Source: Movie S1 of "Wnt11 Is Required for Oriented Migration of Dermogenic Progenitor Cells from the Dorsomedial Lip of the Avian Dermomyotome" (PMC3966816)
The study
The authors electroporate plasmids into the dorsomedial lip (DML) of the dermomyotome, the epithelial part of the somite, in chicken embryos in the egg. They follow the labelled cells in tissue with normal or disturbed Wnt11 and ask what Wnt11 does in the formation of the dermis of the back.

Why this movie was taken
It is a control, without interference with Wnt11. The DML received a plasmid expressing only EGFP (green, marks the transfected cells and their descendants). About 24 hours later, the embryo (stage HH20) was cut into a 175 µm thick transverse slice, fixed to a coverslip and kept at 37°C and 5% CO2. Confocal imaging with a 10x lens; the grey image appears to be transmitted light, showing the whole slice. Single panel. One image every 10 minutes, followed for 10 hours; the file repeats frames (149 frames, about 65 distinct). No clock or scale bar is printed.

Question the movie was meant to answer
Do the EGFP-labelled cells of the DML change position over the hours of filming, and if so, in which directions and to which places in the slice?

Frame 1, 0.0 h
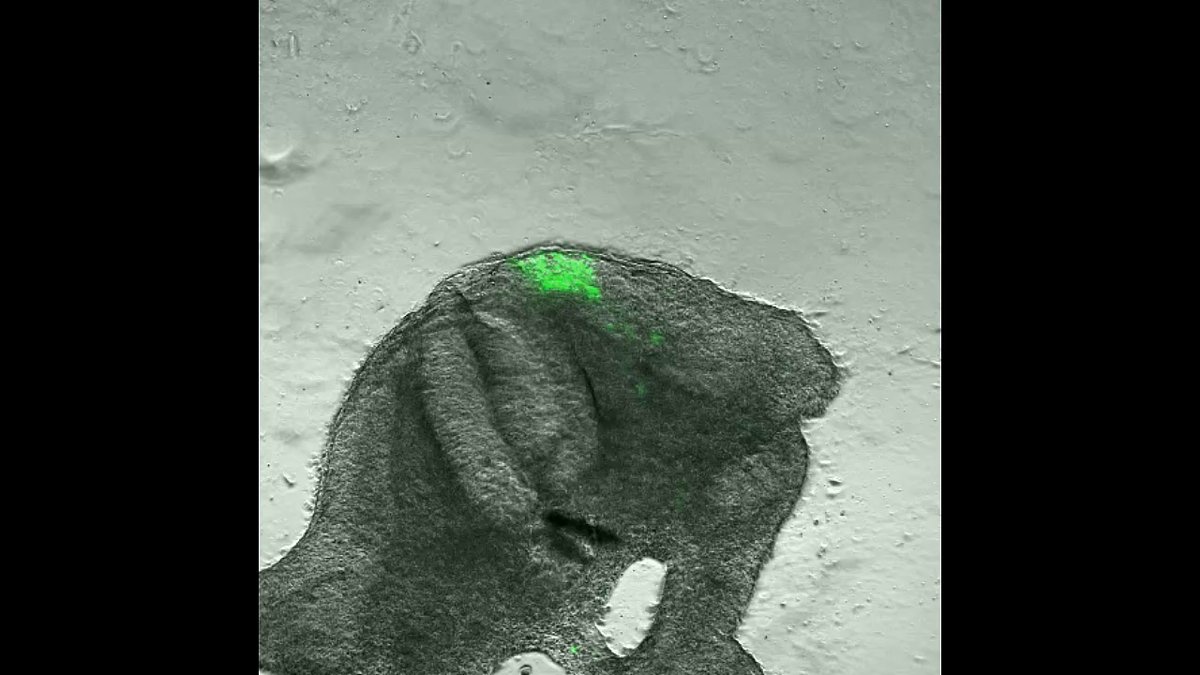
This transverse slice of the HH20 trunk keeps the DML among the tissues that normally signal to it. The two thick walls of the neural tube flank its slit-like lumen, with somite-derived tissue alongside and surface ectoderm as the outer rim; the open space farther ventrally is probably a large vessel or body cavity. The DML is the dermomyotome's medial growth edge, beside the dorsal neural tube. From other work, it responds to Wnts from the neural tube, expresses Wnt11, and supplies cells to the growing dermomyotome and myotome. Some of its descendants lose epithelial organization and enter the space beneath the ectoderm, where they form dermis of the back.

EGFP records descent from electroporated cells, not their fate. With Wnt11 undisturbed, the movie asks where these cells go.

About 24 hours after electroporation, most labelled cells form a dense cluster on one side, just under the ectoderm and dorsolateral to the neural tube, consistent with the DML and adjoining tissue. Fainter cells trail ventrolaterally, probably descendants already added to the dermomyotome or myotome. The cluster does not reach across the dorsal midline, and the opposite side is unlabelled. One frame cannot show movement, nor whether cells at the cluster's edge are still epithelial.

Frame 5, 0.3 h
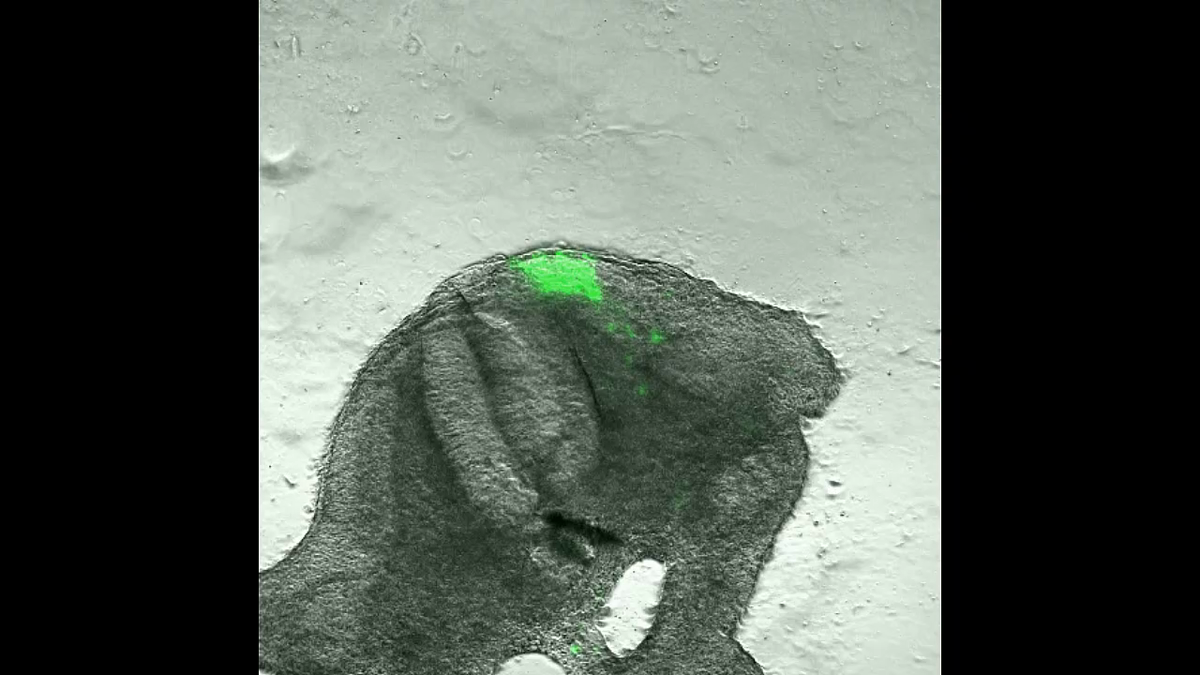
The DML-derived cells have not measurably changed position. The dense cluster keeps the same borders beneath the ectoderm and beside the dorsal neural tube, and the brighter trailing cells ventrolateral to it stay in place. This is expected over one or two 10-minute imaging steps: even cells already leaving the epithelium would probably shift by no more than about a cell diameter, which is hard to resolve with a 10x lens.

EGFP looks stronger and fills the cluster more evenly, and the weak signals farther ventrolaterally and beside the ventral opening, already detectable at 0 h, brighten with it. The rise is abrupt, affects all labelled sites together and coincides with a change in the transmitted-light image, so a small focus or exposure shift explains it better than new EGFP synthesis, division or migration. The ventral specks lie far from the DML and could be autofluorescent cells or debris, so they should not be counted as DML descendants. This frame makes a better baseline for judging later dispersal.

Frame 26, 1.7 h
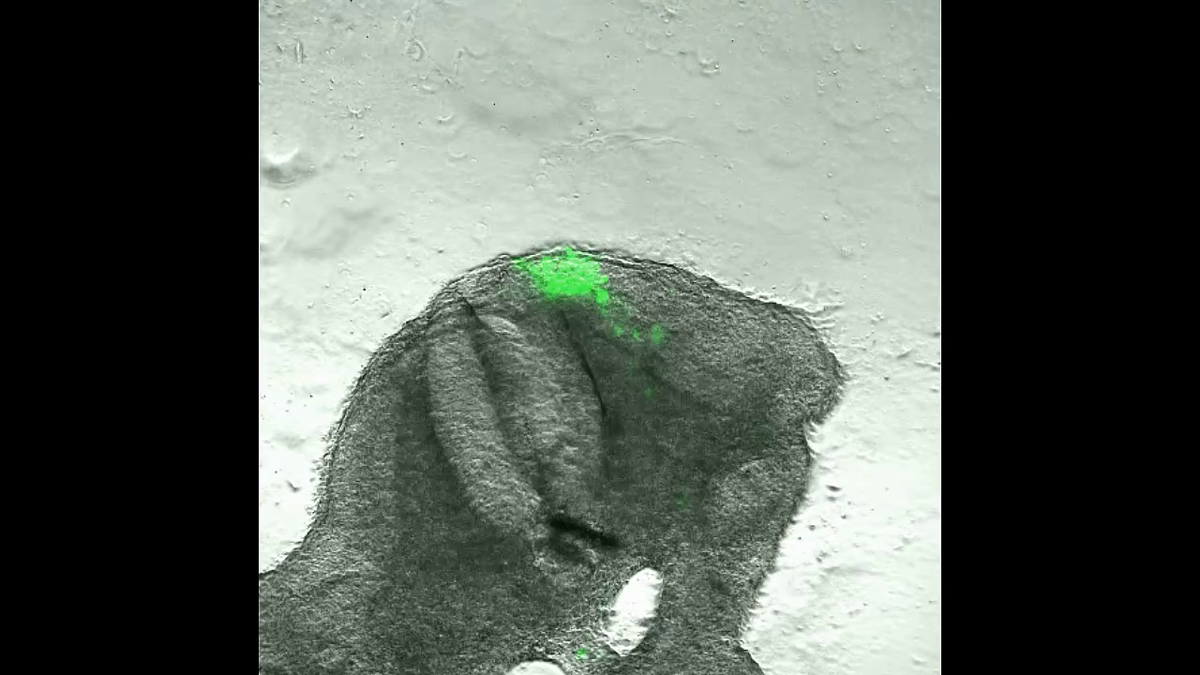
The DML-derived population is beginning to loosen at its dorsal and lateral edges while its core holds together. Labelled signal buds into the thin ectodermal layer above the cluster from about 1.1 h, a small bump grows out of the lateral margin from about 1.3 to 1.5 h, and the bright knot at the ventrolateral corner starts to pinch off from the core. These changes build gradually over several imaging steps, so they are unlikely to be flicker. Cells at the margin may be reducing their contacts and entering the space beneath the ectoderm, toward prospective dermis. The advance is less than a cell diameter, EGFP does not report epithelial state, and signal overlying the ectoderm could also come from labelled ectoderm cells or from another depth.

Ventrolaterally, labelled cells form a beaded tail toward the cells already trailing there, which mostly keep their places in the tissue, and the deepest ones dim. Debris on the coverslip shifts along with the tissue, so much of the small shared displacement is drift of the whole field and not migration.

Unlabelled cells at the lateral edge of the slice begin to spread fine sheets and strands onto the substrate by about 1.5 h, so the tissue is alive and motile. No labelled cells have crossed the dorsal midline.

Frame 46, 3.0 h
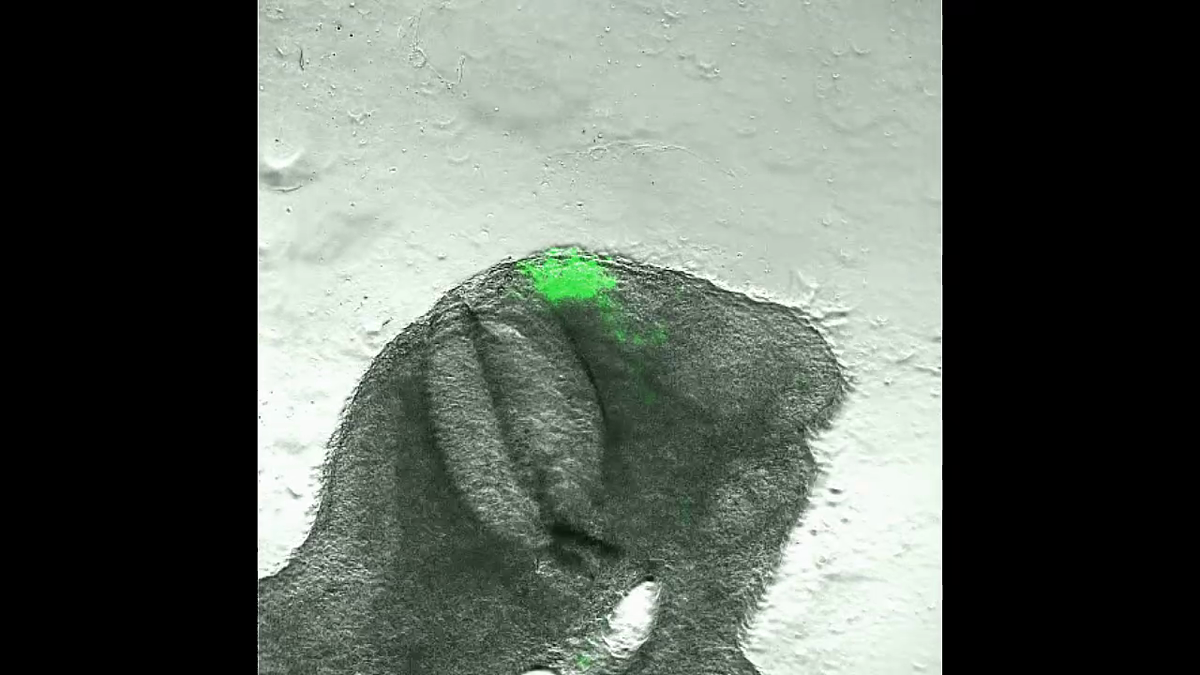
The DML-derived cells are filling the space up to the surface ectoderm. At the end of the previous interval only one or two buds reached it; by 2.4 h several do, and by 3.0 h labelled signal lies along much of the ectoderm above the cluster. The dorsal margin rises toward the surface by about half a cell diameter while the neural tube and surface shift ventrally. The lateral bump also enlarges into a lobe that gains a few micrometres on the tissue. This is the direction expected of cells entering prospective dermis, although labelled ectoderm or a change of depth could add to the signal at the surface.

The bright knot at the ventrolateral corner behaves differently. It persists to about 2.5 h, then disappears within one imaging step as the transmitted-light image abruptly sharpens, leaving a dim haze and the trailing cells in place. A focus change explains this better than cells streaming ventrolaterally. A faint medial group becomes detectable beside the dorsal neural tube from about 2.6 h; refocusing probably helped reveal it, and it lies short of the midline.

Much of the slice's ventral shift is shared by debris on the coverslip and is therefore field drift. A faint signal in the far lateral bulge has no visible path from the DML, so it is not evidence of migration.

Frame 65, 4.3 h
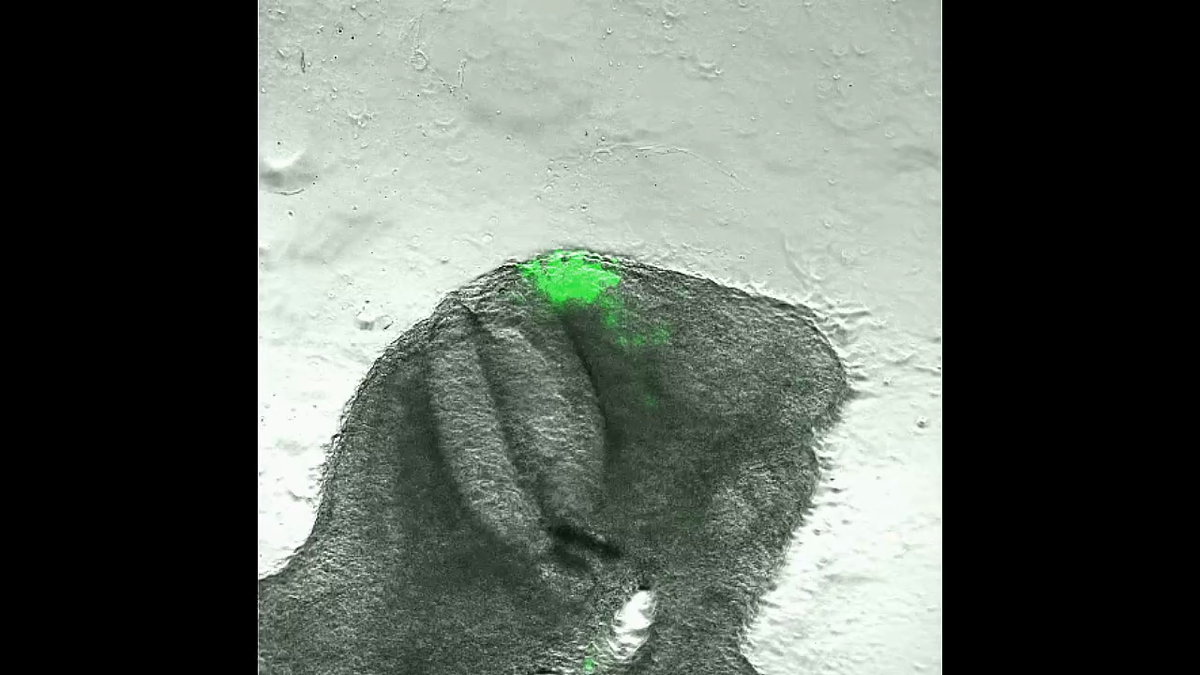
The DML-derived population mostly holds its position over this interval, so the early advance has not turned into rapid dispersal. Its dense core stays beside the dorsal neural tube, and labelled signal continues to line the ectoderm above it without rising farther. The lateral lobe becomes more pointed and advances by less than a cell diameter, barely more than the slice's own shift. This could be slow spread into prospective dermis, but EGFP shows neither cell state nor fate. The faint medial group stays detectable at the same place beside the neural tube.

Ventrolaterally, labelled cells still form a broken string of distinct patches. A new patch becomes distinct just ventral to the cluster's corner at about 3.9 to 4.1 h, but with no traceable approach, so it may have come into focus. The outlying patches keep their places relative to the tissue. They are probably already integrated into dermomyotome or myotome rather than streaming away.

The slice deforms as its ventral opening narrows again, while coverslip debris now stays nearly still. Unlabelled strands at the lateral edge lengthen clearly by 3.9 h. No labelled cells clearly cross the midline.

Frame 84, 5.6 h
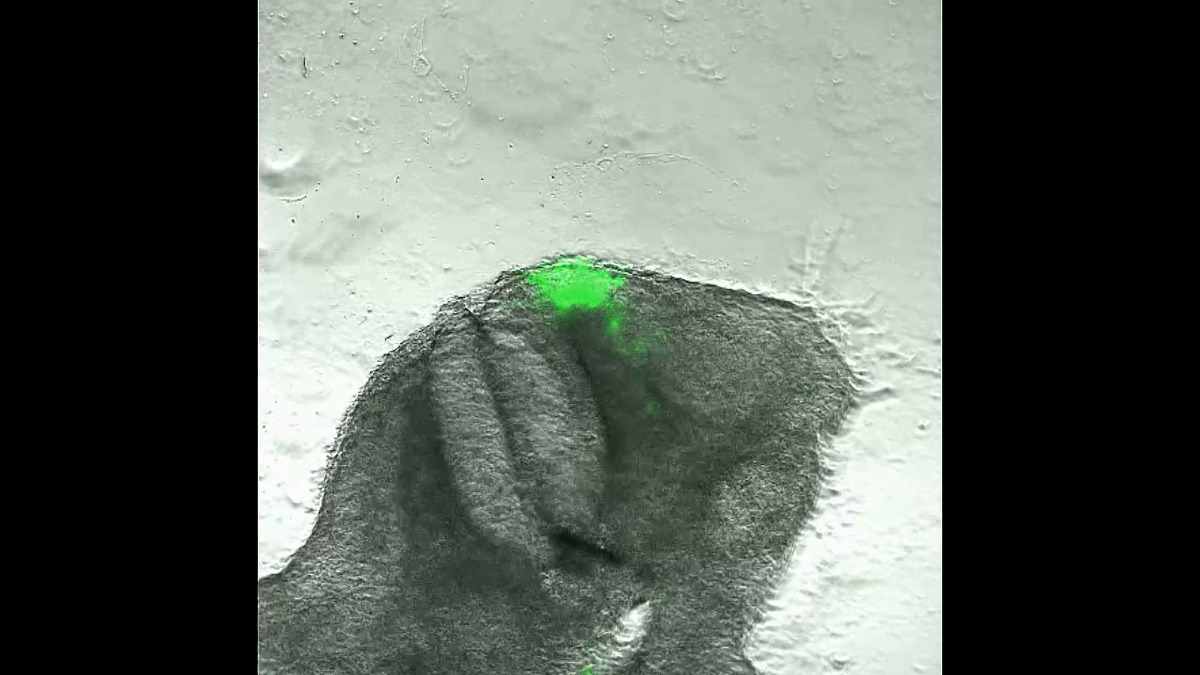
The DML-derived population still holds together. Its dense core moves slightly ventrally and laterally along with the dorsal neural tube while debris on the coverslip stays put, so deformation of the slice carries it. The lateral lobe keeps its place under the ectoderm relative to the tissue, the faint medial group stays beside the neural tube, and no labelled cells clearly cross the midline.

The ventrolateral string changes pattern. The compact patch near the cluster's corner sharpens, the lateral patch fades, and a deeper patch becomes distinct by 5.6 h, so the string now appears more ventrally directed, along the probable dermomyotome or myotome. Most of this happens between 5.1 and 5.4 h, when the transmitted-light image softens across the whole slice, and the patches barely move relative to the tissue. A change of focal depth therefore explains it better than rapid migration.

The slice is mechanically active: its ventral opening shrinks by about a third, and the strands at the unlabelled lateral edge, already present before this interval, lengthen and multiply. These are probably cells spreading onto the substrate or pulling it into wrinkles, not DML descendants.

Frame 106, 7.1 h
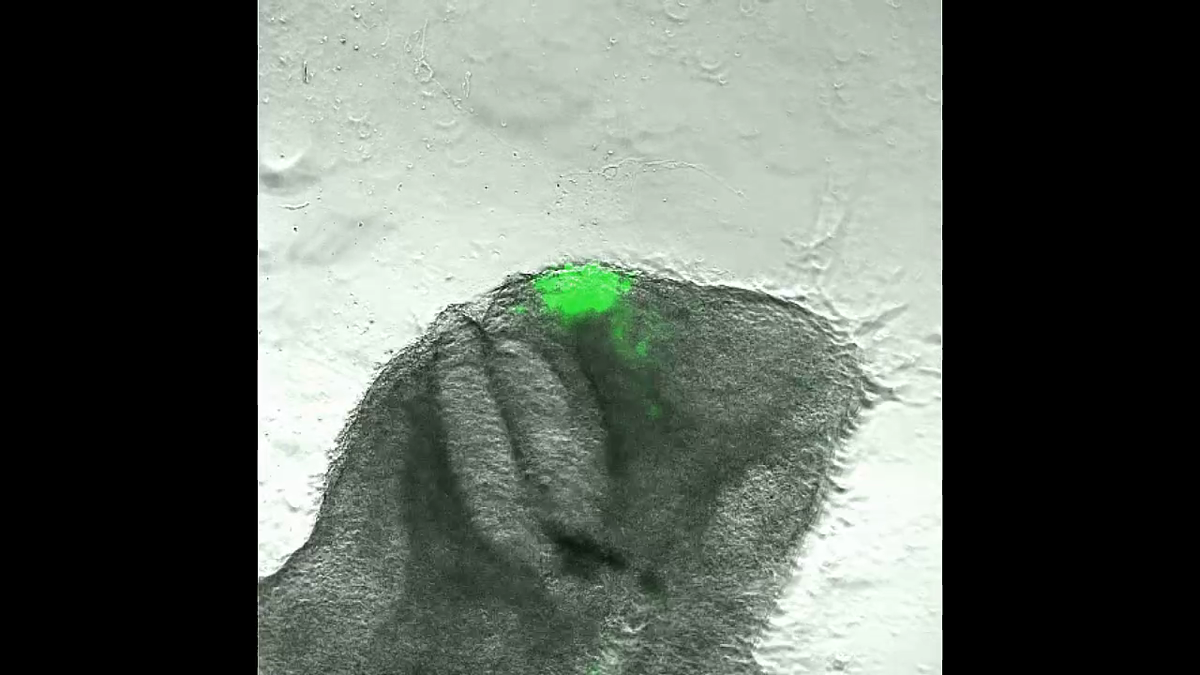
A labelled cell or small group is separating from the lateral margin of the DML-derived cluster, just under the ectoderm. The lobe seen there earlier narrows at its base and rounds up from about 6.2 h, and by 7.1 h it is a compact body divided from the core by a thin gap. It has not moved farther laterally than the surrounding tissue, so this looks like loss of contact more than travel. It is consistent with a cell entering the subectodermal space, although a change in depth could also reveal the gap. The rest of the core stays cohesive and is carried ventrally and laterally with the dorsal neural tube.

The medial group beside the neural tube brightens about threefold and becomes compact between 6.0 and 7.1 h, without moving from the site where it was already faint. It is therefore not a cell newly arriving from the cluster; rounding up or a change in depth fits better. It stays short of the midline.

Ventrolaterally, the corner patch fades into a diffuse streak while its deeper neighbour becomes distinct, mainly after 6.1 h. Both stay nearly fixed relative to the tissue, as does the deepest patch, so cells along the probable dermomyotome or myotome are not streaming ventrally.

The ventral opening closes almost completely by about 6.8 h, and strands keep spreading at the unlabelled lateral edge.

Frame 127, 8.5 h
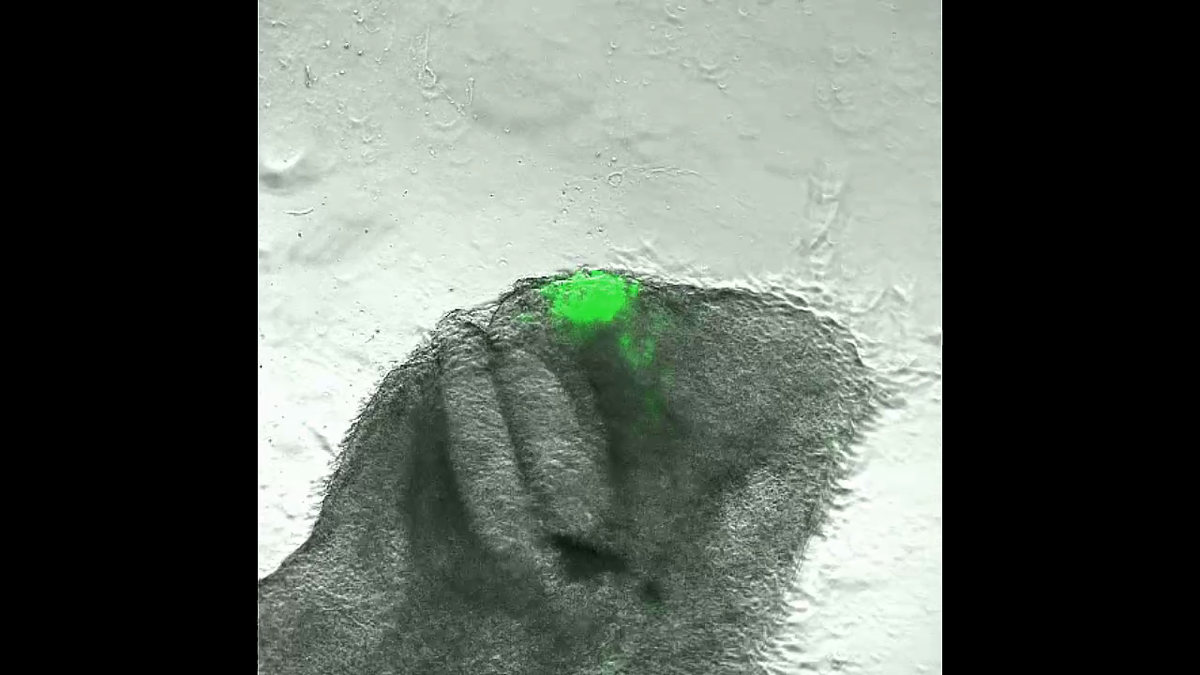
The DML-derived population remains cohesive, and most of its displacement is still passive: the core and dorsal neural tube move ventrally and laterally together by similar amounts. The rounded labelled body beneath the ectoderm stays distinct at the cluster's lateral edge and gains roughly half a cell diameter laterally on the nearby surface. This fits slow movement in the subectodermal space, at the limit of what this slice can resolve. The medial group also persists, so it is probably a real labelled cell or small group. It keeps its place beside the neural tube and does not advance toward the midline.

Ventrolaterally, the corner patch and its deeper neighbour become joined by an arc of weaker signal, making a loop, and the deepest patch turns into a diffuse streak. Weak signal also lingers between this loop and the ectoderm. Changing depth or cell shape along the probable dermomyotome or myotome could produce this; no front moves outward there.

Unlabelled cells now extend from the surface near the cluster as well, and by about 8.1 h a branched process stands out beyond the ectoderm. Cells in the slice are therefore alive and motile, which makes the core's cohesion harder to blame on a dying slice.

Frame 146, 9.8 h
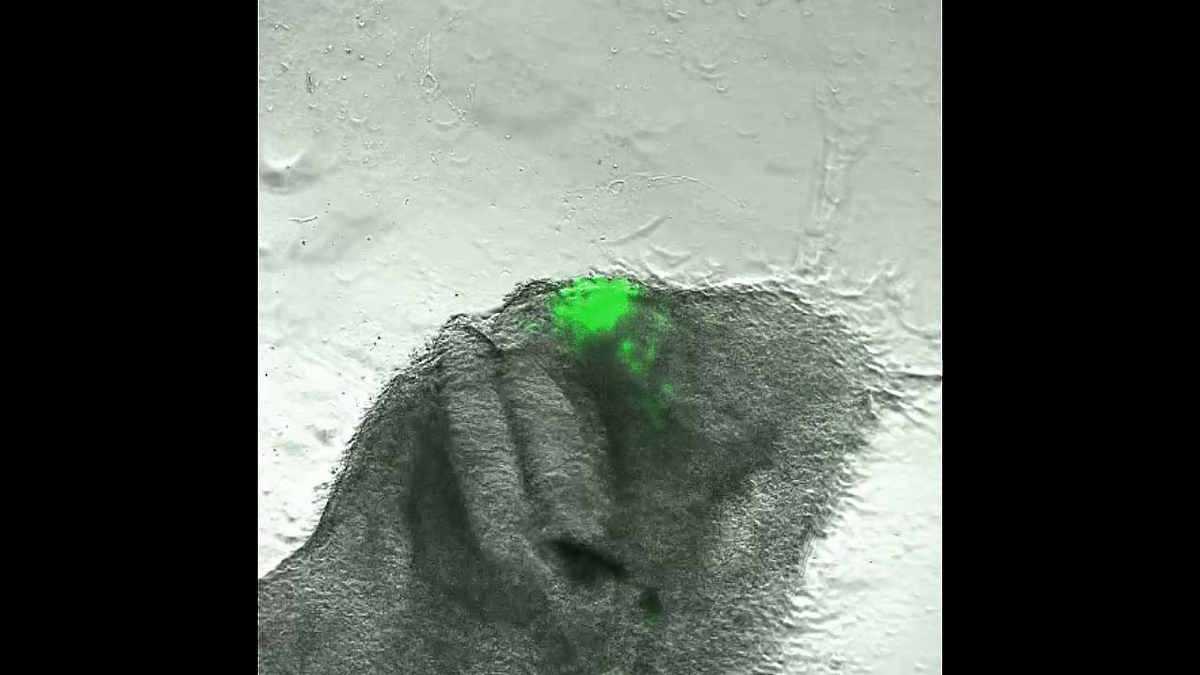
The DML-derived cells end the movie as a cohesive core with a sparse fringe, and no late burst of dispersal appears. The core moves slightly ventrally with the overlying surface and dorsal neural tube, so most of its shift is still passive. The labelled body at the lateral margin flattens against the ectoderm from about 9.2 h without advancing farther. The medial group holds its place beside the neural tube, short of the midline.

From about 8.9 h the ventrolateral loop resolves into separate small patches, and the deep streak sharpens into distinct spots. Weak patches also become clearer in the tissue between this string and the ectoderm. These spots may be individual cells or small groups in dermomyotome, myotome or prospective dermis. Because they sharpen together with little outward movement, changing depth probably contributes.

Unlabelled cells are more mobile: the branched process beyond the ectoderm lengthens, and by about 9.4 h an elongated cell or strand lies clear of the surface, while the lateral strand also lengthens.

